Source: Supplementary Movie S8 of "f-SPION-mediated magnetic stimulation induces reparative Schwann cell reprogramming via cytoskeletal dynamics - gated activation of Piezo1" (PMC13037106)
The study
The authors made actin-binding magnetic nanoparticles (f-SPIONs) that are taken up by cultured rat Schwann cells (RSC96 line), pull on them with a gradient magnetic field (GMF), and test how the cells respond to this force.

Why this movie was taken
It is part of the tests of the mechanosensitive ion channel Piezo1. Cells are loaded with Fluo-4 AM (green, brighter when cytosolic calcium rises) and filmed live by confocal microscopy. Four labelled panels: top left, f-SPIONs+GMF; top right, GsMTx4 (10 µM, inhibitor of Piezo channels); bottom left, f-SPIONs+GMF+GsMTx4; bottom right, Yoda1 (10 µM, Piezo1 agonist). Stated recording: 650 s, 2.16 s between frames; the first 50 s are baseline and GMF exposure starts after that. The file has more frames than this implies, so the panels may play in turn or repeat (unsure). White outline and short white arrows are added by the authors; yellow arrows, if shown, give the GMF direction. Scale bars 50 µm.

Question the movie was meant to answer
How does the calcium signal behave over time in each of the four conditions, and does it differ between them?

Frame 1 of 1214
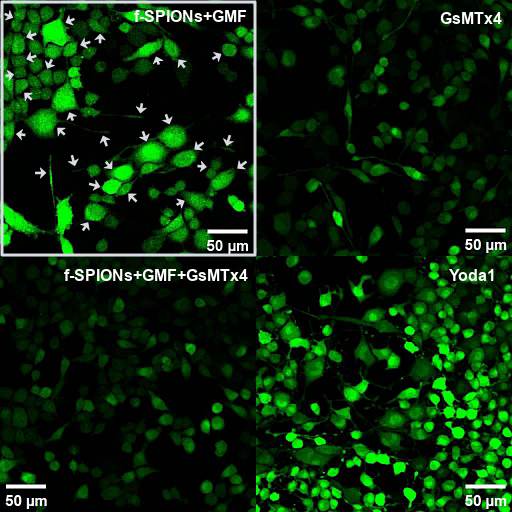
These RSC96 Schwann cells keep resting cytosolic calcium very low, typically near 100 nM in mammalian cells, because pumps export it or load it into the ER. Outside, calcium is about ten thousand times higher, so even brief opening of a cation channel lets it rush in. Piezo1 is such a channel: membrane tension flattens its curved, three-bladed trimer and opens the pore. ER release can then enlarge or spread the signal. Here the internalised particles bind actin, so the field gradient should pull on the cytoskeleton and, probably through it, on the membrane. GsMTx4 inserts in the bilayer and blunts tension gating, though it also affects other cationic mechanosensitive channels; Yoda1 favours Piezo1 opening chemically, without a pull.

At the start, calcium reporting is already uneven. In the f-SPIONs+GMF culture, a few large or spindle-shaped cells and some thin processes fluoresce strongly among dimmer rounded neighbours. Both GsMTx4 cultures are mostly dim, while many Yoda1 cells are near saturation, leaving little room to report a further rise. Fluo-4 is not ratiometric, so dye loading, cell thickness and gain could produce these differences; one frame cannot show that Yoda1 has acted or GsMTx4 has lowered calcium. Each culture's change from its own baseline will be the test.

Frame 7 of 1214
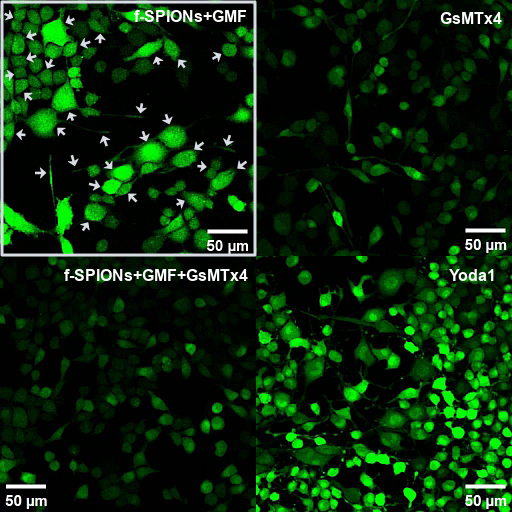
The Schwann cells in the f-SPIONs+GMF culture are holding calcium steady, with entry and leak balanced by pumping. The strongly fluorescent large and spindle-shaped cells, the dim rounded ones and the thin processes all keep their Fluo-4 levels, apart from grain-like flicker, and no cell flashes or passes a wave to a neighbour. If each movie frame is one recorded frame, only about 13 s have passed, so this is still baseline, before the field is applied. The uneven signal is therefore standing variation between cells, not a response to pull, and particle uptake alone triggers no visible transient in this short window.

The other three cultures look frozen, and the outline probably marks the one culture now playing: 650 s at 2.16 s is about 301 frames, and four such runs nearly fill the 1214. Their stillness therefore says nothing yet about GsMTx4 or Yoda1.

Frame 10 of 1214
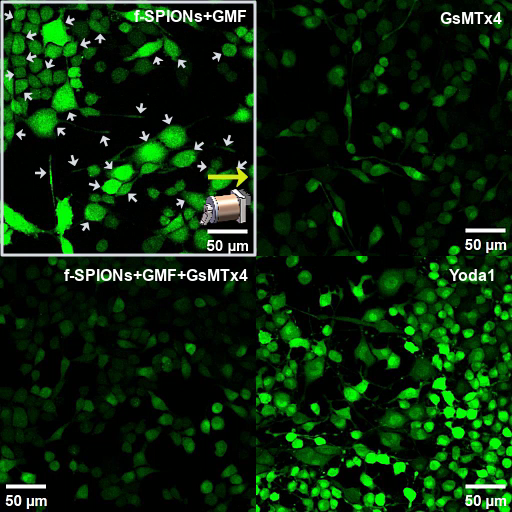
The field is now marked as on, with its pull directed along the arrow toward the drawn magnet, but the f-SPIONs+GMF cells have not yet visibly raised their calcium. The large cells in the central cluster, their dimmer neighbours and the thin processes keep their Fluo-4 levels within the flicker, and no soma or process shifts toward the magnet.

Piezo1 can open within milliseconds of a tension rise, so channel speed is unlikely to explain the lack of response. Probably the actin network, which is viscoelastic, has not yet passed enough load to the membrane, or brief openings admit too little calcium to outpace buffering and pumping. Gradual loading would predict a slow rise, starting at different times in different cells.

The field mark appears between frames 7 and 10, about 15–20 s if each movie frame is one recorded frame, rather than the stated 50 s. Either the mark is drawn early or the field came on early in this culture, so any rise in the next half minute cannot be assigned to the pull on timing alone.

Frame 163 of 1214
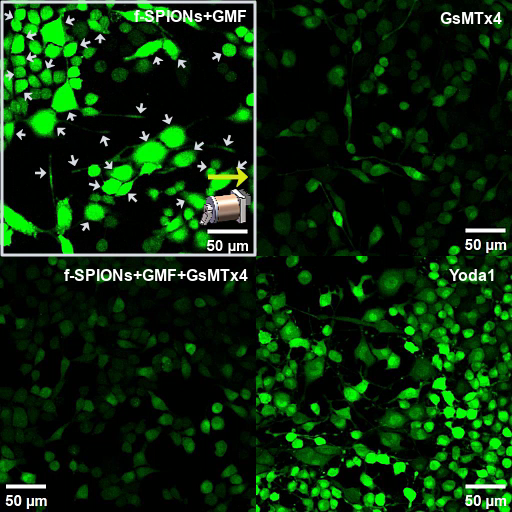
The f-SPIONs+GMF cells are now accumulating cytosolic calcium as a slow, staggered rise that begins almost at once. The later responders gain about 4% by frame 19 and 10% by frame 37, each cell starting its climb at its own time; the typical measurable cell stands about 17% above its start by frame 87 and 32% by frame 163. The small round cell beside the central cluster climbs smoothly and nearly saturates by frame 70. The packed small cells near the magnet-distant edge level off by about frame 145. Entry, perhaps with ER release, must be outpacing buffering and pumping; Piezo1 is a candidate, but only the GsMTx4 comparison can test that. If the field really began at 50 s, the climb started in the baseline; if the mark is right, it followed within seconds.

The response is cell-specific. Several dim round cells barely change, and a few cells peak near frames 70–110 and then fall back. The vertical thin process halves by about frame 60, recovers by 120 and fades again, so bleaching alone cannot explain it. No ordered wave is evident, and somata stay in place, so any pull acts without visibly dragging cells. Saturation hides further rises in the strongest responders.

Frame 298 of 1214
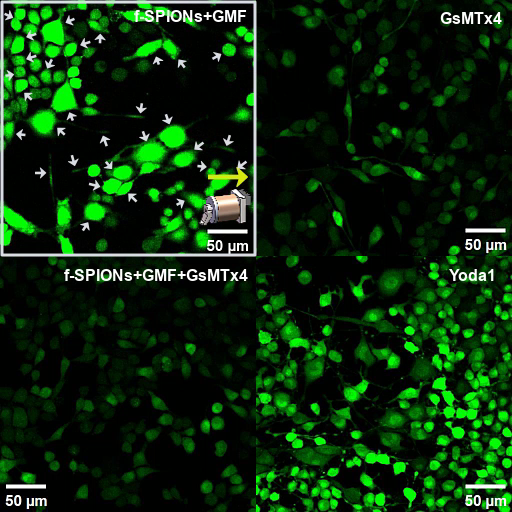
The f-SPIONs+GMF cells have passed their calcium peak and now lose part of it slowly, so removal has slightly overtaken entry. The typical measurable cell slips from about 32% to 20% above its start, and the packed small cells lose roughly a tenth of their signal. The small round cell by the central cluster and the brightest large somata stay saturated, which hides any decline there. Individuals differ: a few cells that peaked early return to or below their starting level, while others near the magnet and in the central cluster are still gaining. No cell oscillates. Mouse Piezo1 expressed in HEK cells inactivates with a time constant near 16 ms [PMC4456433], so calcium lasting minutes would need non-inactivating or repeatedly opened channels, or a second route such as store-operated entry.

The thin processes fade, and the elongated cells and the large central soma dim at their margins around still-bright cores. Pumps could clear these thin regions quickly because of their high surface-to-volume ratio, but bleaching or focal drift would also show there first. Somata still stay in place. The other three cultures remain frozen, so Piezo1's role is still untested.

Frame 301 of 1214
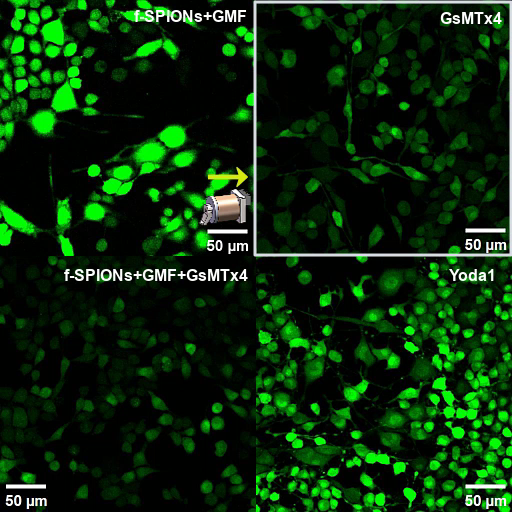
The f-SPIONs+GMF cells end their run with calcium still raised, though many are below their earlier peak: the large somata, the small round cell and most packed small cells keep strong Fluo-4 signals at the last frame, so no culture-wide return to baseline was captured while the field was marked as on. The outline has now passed to the GsMTx4 culture, which confirms that the cultures play in turn, about 300 frames each.

The GsMTx4 cells look brighter than in their still image, spindle-shaped and round cells alike, with many faint neighbours now visible. A culture-wide step within three frames, coinciding with the switch, is probably a change to another time point or display level, not calcium entry. If the still came from late in the run, these cells should dim as it plays, through bleaching or falling calcium. The dim first-frame image of this culture is therefore not a safe baseline; its baseline should be read from here.

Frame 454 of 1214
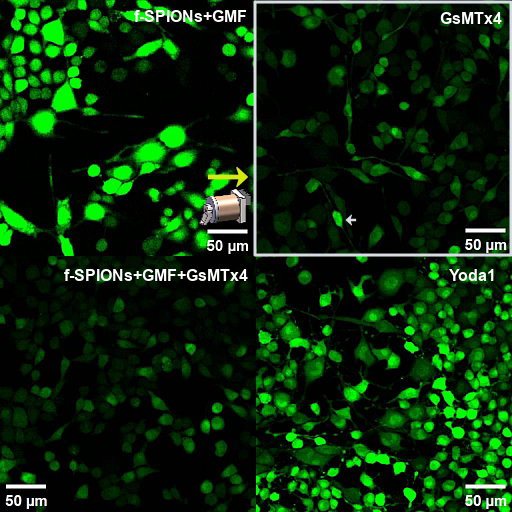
The Schwann cells in GsMTx4 keep calcium near or below their own baseline, with no culture-wide rise and no wave over about 150 frames, roughly 330 s if each is one recorded frame. Nearly all somata and spindle-shaped cells fade gradually, by about a fifth in the typical cell and fastest at first, fitting my expectation that the dim still came from late in this run. Bleaching or dye loss is probably enough to explain this; less resting entry through blocked channels is possible, but a single-wavelength dye cannot separate them.

The authors' arrow marks a small spindle-shaped cell that departs from this. It holds its level for about 70 frames while neighbours fade, then climbs to nearly 20% above its start, and the dim flat spindle cell lying against it also begins to gain. That suggests a modest, local calcium rise, perhaps by ER release or a route GsMTx4 does not block.

Most of these cells are far from saturation, so a broad rise would have shown. Imaging time and this drug alone therefore do not reproduce the f-SPIONs+GMF response. With neither particles nor field here, block of the pull-evoked response remains untested.

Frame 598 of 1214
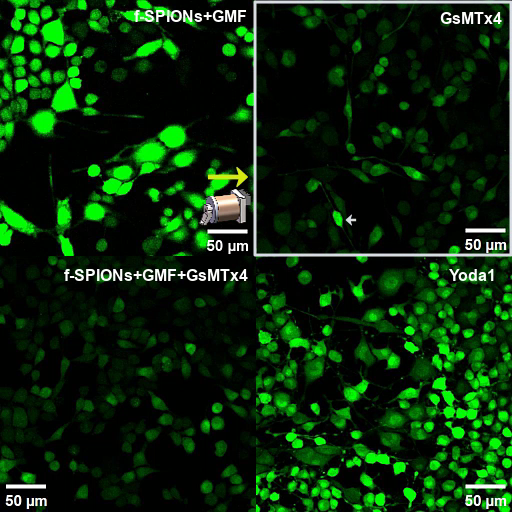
The Schwann cells in GsMTx4 show no broad calcium rise to almost the end of their run, with resting leak and pumping apparently still balanced. Typical cells lose about another eighth of their Fluo-4 signal over these 144 frames, gradually and without flashes, waves or a delayed rise, leaving them near 70% of their start. This slow, shared fading still fits bleaching or dye loss better than an active calcium response.

The arrowed small spindle-shaped cell keeps climbing, to about a third above its start, without spiking. The dim flat spindle cell lying against it rises as well, to nearly 30% above its start, while other neighbours fade. Calcium may therefore be raised in both, perhaps by a leak or ER release that GsMTx4 does not block, and possibly shared between them; glow from the brighter cell could add to the second. Processes and somata keep their shape, so there is no sign of gross toxicity.

The f-SPIONs+GMF cells had already risen strongly by the matching point of their run. The quiet here makes imaging alone an unlikely cause, but the particle-plus-field culture with GsMTx4 is still needed to test channel block.

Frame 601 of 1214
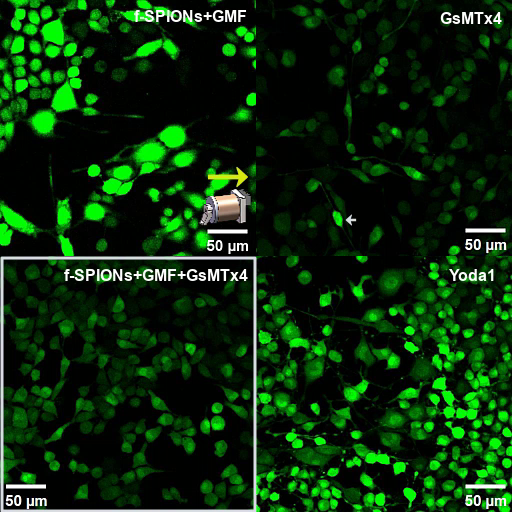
The GsMTx4-only culture finishes its run without a broad calcium rise, and the outline passes to the decisive test: Schwann cells carrying f-SPIONs with their mechanosensitive channels inhibited. These cells are probably at resting calcium, since no field mark is shown in their panel yet. Most somata, spindle-shaped cells and faint neighbours look brighter than in their still image. The step comes within three frames at the switch, across nearly the whole culture, so it is probably a jump from a late still to the start of the run rather than calcium entry.

If so, this culture should dim as it plays, much as GsMTx4 alone did. The somata hold nearly the same positions in both images, which would mean little net dragging. Most cells are well below saturation, so a pull-evoked rise would be visible. If Piezo-type channels carry the earlier response, it should be absent or much smaller here; a similar staged rise would point to another route or incomplete block.

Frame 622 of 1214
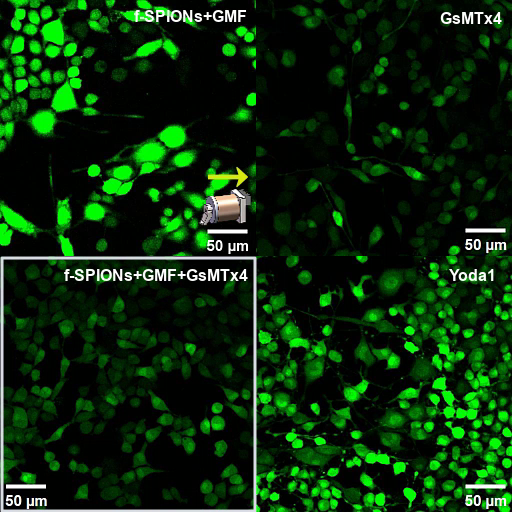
The particle-loaded Schwann cells with GsMTx4 show no general calcium rise; instead Fluo-4 slips by about a tenth in the typical soma or spindle-shaped cell within some 45 s. GsMTx4 alone lost about 6% over the same stretch, so the fade here is somewhat quicker. This early, shared fade supports the prediction that the culture would dim toward its late still. Bleaching or dye loss is the simplest cause, though falling resting calcium is possible. One elongated cell near the upper edge goes the other way and gains a little over a tenth, an isolated rise before any field is marked.

No field mark has appeared, so this is probably still the stated 50 s baseline. The quiet therefore gives a reference level but does not yet show that GsMTx4 blocks a pull-evoked rise, and the fade that starts before the pull cannot be caused by it. The mark came on by frame 10 in the first culture, so field onset may not be drawn consistently.

One rounded cell deepens a notch in its margin, probably through ordinary cortical actin remodelling, without a clear calcium change. Other somata stay in place.

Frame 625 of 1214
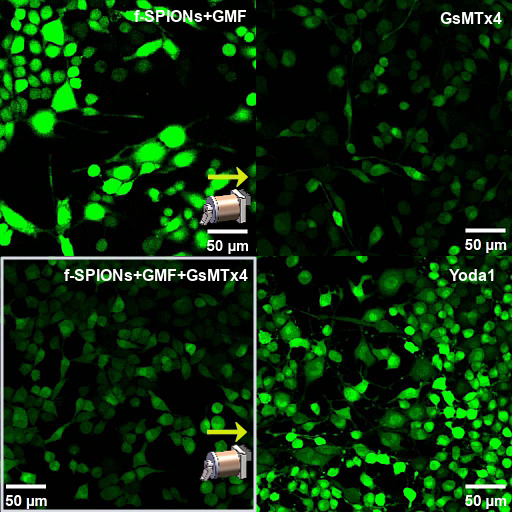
The particle-loaded Schwann cells in GsMTx4 now have the field marked as on, with the pull along the arrow toward the drawn magnet, but their calcium stays near rest. Somata and spindle-shaped cells keep their Fluo-4 levels within the flicker, apart from the continuing shared fade, and none shifts toward the magnet.

The mark appears about 23 frames after this run began, close to 50 s at 2.16 s per frame. This matches the stated baseline and supports one recorded frame per movie frame. The first culture's mark came at only 15–20 s, so its true field onset stays uncertain and the two cultures can be aligned only roughly.

This silence does not yet demonstrate block, because the cells without inhibitor also showed almost no change in the first few frames after their mark. Their small round cell had nearly saturated by about frame 70, so the comparable point here is roughly frames 670–685. If GsMTx4 prevents tension gating, even as actin is pulled, the staggered rise should be missing or weak by then. The drawn magnet hides several cells, including most of the notched one.

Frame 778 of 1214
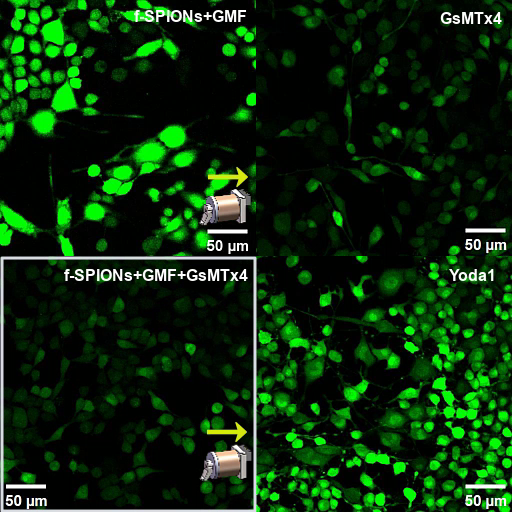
With their mechanosensitive channels inhibited, the particle-loaded Schwann cells do not mount the staggered calcium rise under the field. Fluo-4 instead fades in nearly every soma and spindle-shaped cell, by about 40% of the starting level, more slowly later on, with no wave or widespread delayed rise. The comparison point near frames 670–685 has passed, as has the stage equivalent to frame 163, when many uninhibited cells had risen strongly. Most cells here are far from saturation, so a comparable rise should have shown.

GsMTx4 probably keeps the pull on actin from opening tension-gated channels, removing the entry that fed the earlier response. This supports a Piezo-type route but does not single out Piezo1, because the toxin blocks related channels. The fade is deeper than with GsMTx4 alone, about 23% by the same stage. Faster bleaching, dye loss or falling resting calcium could explain the difference, and a small rise could be masked.

The elongated cell near the upper edge that rose before the field peaks about 30% above its start near frame 670 and then sinks back, an isolated transient. A small bright cell in the upper half merely fades less than its neighbours. Somata hold position, so force transmission itself remains unseen.

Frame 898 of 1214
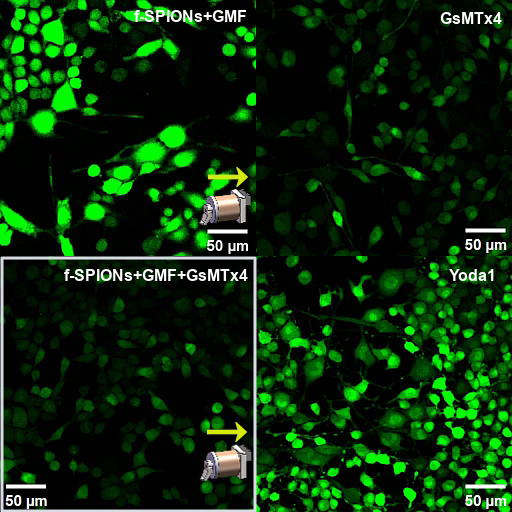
The particle-loaded Schwann cells with GsMTx4 show no broad calcium rise to almost the end of their run, so the block lasts through roughly 590 s of marked field. No staggered rise, wave or culture-wide late recruitment appears. The fade has nearly levelled off: typical cells lose about 5% more and end near 57% of their start, against about 70% with GsMTx4 alone. Bleaching or dye loss remains the simplest cause. A very late response, as slow actin loading might have allowed, now looks unlikely.

A minority depart from this. About one measured cell in twelve regains more than a tenth of its signal, and a rounded cell just above the arrow gains about 5%, yet these cells stay below their own starting level. The small bright cell in the upper half dims slightly. Such isolated gains could reflect ER release, residual channel opening or slight rounding that thickens the cell in the optical section.

Channel block remains the best explanation, but the movie shows no later calcium challenge proving that these dim cells could still respond, nor a particles-without-field culture. Yoda1 can next test whether Piezo1 opening alone raises calcium.

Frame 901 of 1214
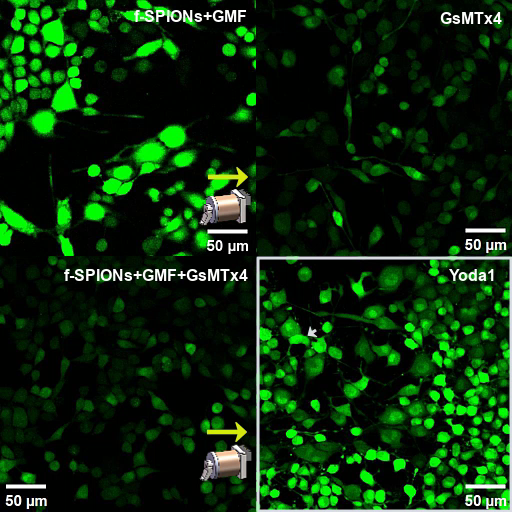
The particle-loaded cells with GsMTx4 end their run without a broad calcium rise, and the outline passes to Yoda1, where Piezo1 is challenged chemically without particles or field. Calcium reporting is already high here: many small rounded cells are near Fluo-4 saturation, while large flat cells and packed cells in the upper part of the culture retain room to rise. Either Yoda1 has already acted or this is an unusually bright baseline; its addition time is not marked.

Unlike the GsMTx4 cultures, these cells do not brighten together at the switch. Several packed small cells look dimmer than in the still image, while some large flat cells look brighter. If the still comes from late in this run, the former should gain calcium as it plays and the latter fade, a cell-specific response that could reflect differing Piezo1 levels. The whole culture is offset slightly from the still, so drift, not migration, is likely. The authors' arrow picks out one elongated, already bright cell to follow.

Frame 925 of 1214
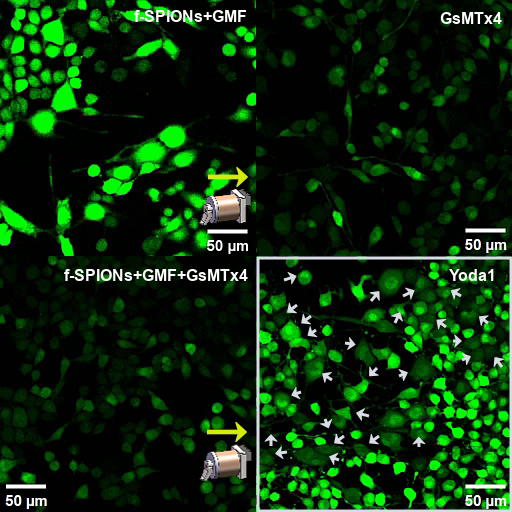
The Schwann cells in the Yoda1 culture show no general calcium surge yet, but they are not silent. The typical cell changes by only about 2%, several large flat cells and other somata fade, and the saturated round cells stay bright. A packed cell in the upper right, however, brightens by roughly three quarters within about ten frames and holds that level, and a neighbour or two begin to rise. Individual cells therefore already raise calcium during what should be baseline, so any later gain must exceed this spontaneous activity. Bleaching could explain the fades, or resting calcium settling as pumps outpace leak.

At the end of the interval the whole culture jumps together by roughly a fifth of a cell width within three frames, too uniformly and too fast for migration. At about 24 frames, roughly 52 s, this falls near the end of the stated baseline, so it probably reflects a disturbance of the dish as Yoda1 is added, though no mark confirms that. If so, Piezo1 opening should now raise calcium.

The authors' arrows now mark over twenty cells, not one, many of them flat or dim cells below saturation. These can still report a rise; the saturated round cells cannot.

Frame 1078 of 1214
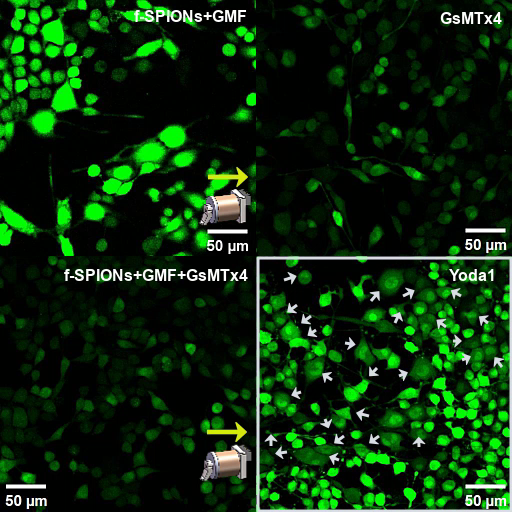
The Yoda1-treated Schwann cells now raise cytosolic calcium cell by cell and out of step, fitting Piezo1 opened chemically without pull. Of 74 measurable cells, about a third gain more than 20% by frame 1000 and nearly half by 1078, and a few at least double; the typical cell is unchanged. The risers are mainly those that began dim. The pointed cell near the centre gains about 60% and largely keeps it. One packed cell in the upper right climbs more than fourfold by about frame 1003 and then declines, and the large round flat cell near the top edge rises by nearly a third before slipping back. The large dim cell right of centre first loses signal, then rises by frame 1078.

Many gains are slow transients. A packed upper-right cell rises, falls and rises again over roughly 60 frames (about 130 s), and the isolated round cell at the upper left drops to less than half and partly recovers. Neither GsMTx4 culture showed such peaks, so bleaching or noise is unlikely. Repeated entry coupled to ER release and refilling could produce them, though some cells were active before the jump. Saturated round cells remain uninformative, so response size cannot be ranked against the pulled cells.

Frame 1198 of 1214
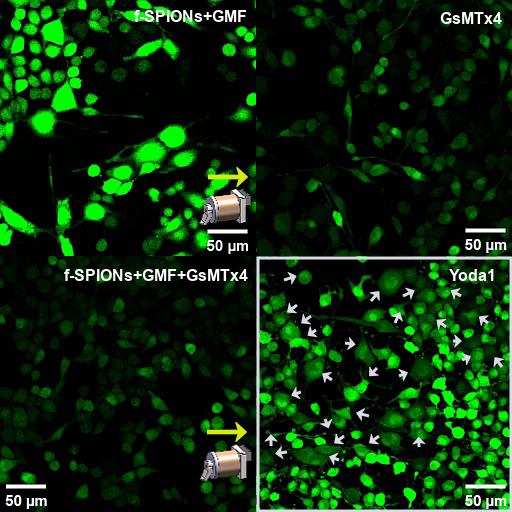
The Yoda1-treated Schwann cells now lose calcium signal on balance, while some keep rising and falling on their own schedule. The typical cell ends about 9% below its start and over a third have lost more than 15%. The large round flat cell near the top edge returns to its starting level, the cell right of centre falls below its own, and the pointed central cell gives back part of its gain. Pumps may be catching up as Piezo1 inactivates or cells adapt, but bleaching, dye loss or focal drift could give the same slow fade.

Activity has not stopped. About one measured cell in ten rises by a further 20%. The isolated round cell at the upper left recovers to its early brightness near frame 1138 and then dims, and a packed upper-right cell dips and brightens once more. No ordered wave links them, so each cell probably cycles entry, ER release and clearance independently.

Across the runs, the pulled culture climbs in a staggered way to a mostly sustained level, the Yoda1 culture shows transients in a subset, and neither GsMTx4 culture rises broadly. That supports Piezo1 as a plausible route, without proving it carries the pull-evoked entry.

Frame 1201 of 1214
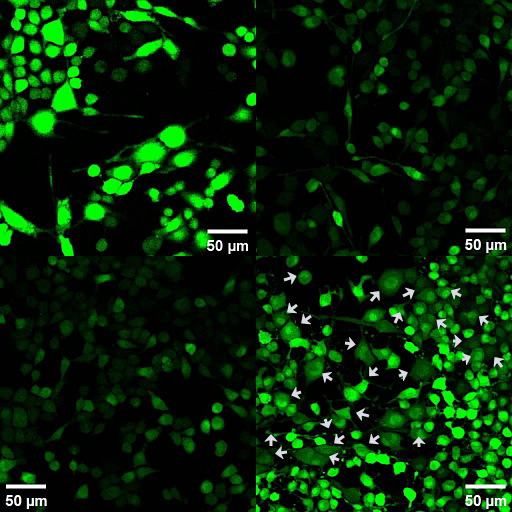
The Schwann cells show no new calcium change as the last run ends. The Yoda1 cells keep their uneven Fluo-4 signal, and the other cultures are held at late images. The field marks vanish along with the labels and outline, so this is probably an end card and not the magnet being switched off; recovery after force remains untested.

Removing the drawings uncovers cells hidden through most of the runs. With GsMTx4 the particle-loaded cells that lay behind the drawn magnet are dim to moderate and well below saturation, so that area conceals no strong late rise. The notched cell is among them, its notch still present and its soma in place, consistent with slow cortical remodelling without a large calcium rise or visible dragging. In the uninhibited culture, the uncovered cells include several near saturation beside moderate ones, as elsewhere in that culture. The contrast thus extends to the hidden cells, though only as end states.

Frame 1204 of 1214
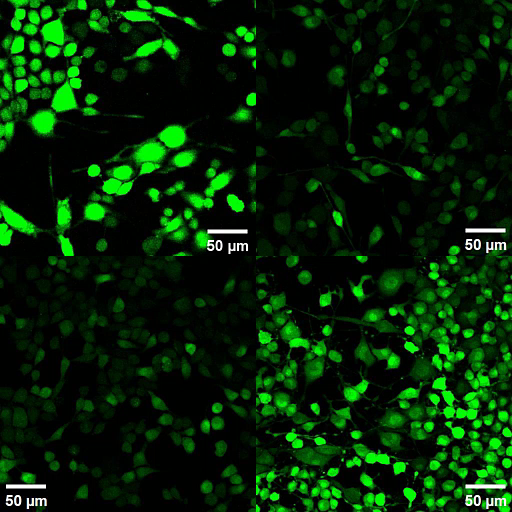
The Schwann cells show no further calcium change: every soma and process keeps its Fluo-4 level, shape and place, and the only difference is that the authors' arrows in the Yoda1 culture have been removed. The images are probably held stills, so this steadiness says nothing about whether calcium entry and pumping are still balanced.

With the arrows gone, the Yoda1 cells they marked, such as the large round flat cell near the top edge and the pointed central cell, can be seen to end at moderate signal, below saturation, beside saturated round neighbours. Their modest gain and partial fade were therefore not cut short by the dye's ceiling. This fits limited Piezo1 entry, or entry largely offset by pumping, in these flat cells, though their thinness and dye loading also lower the signal. The small areas the arrows covered reveal no hidden strong responder.

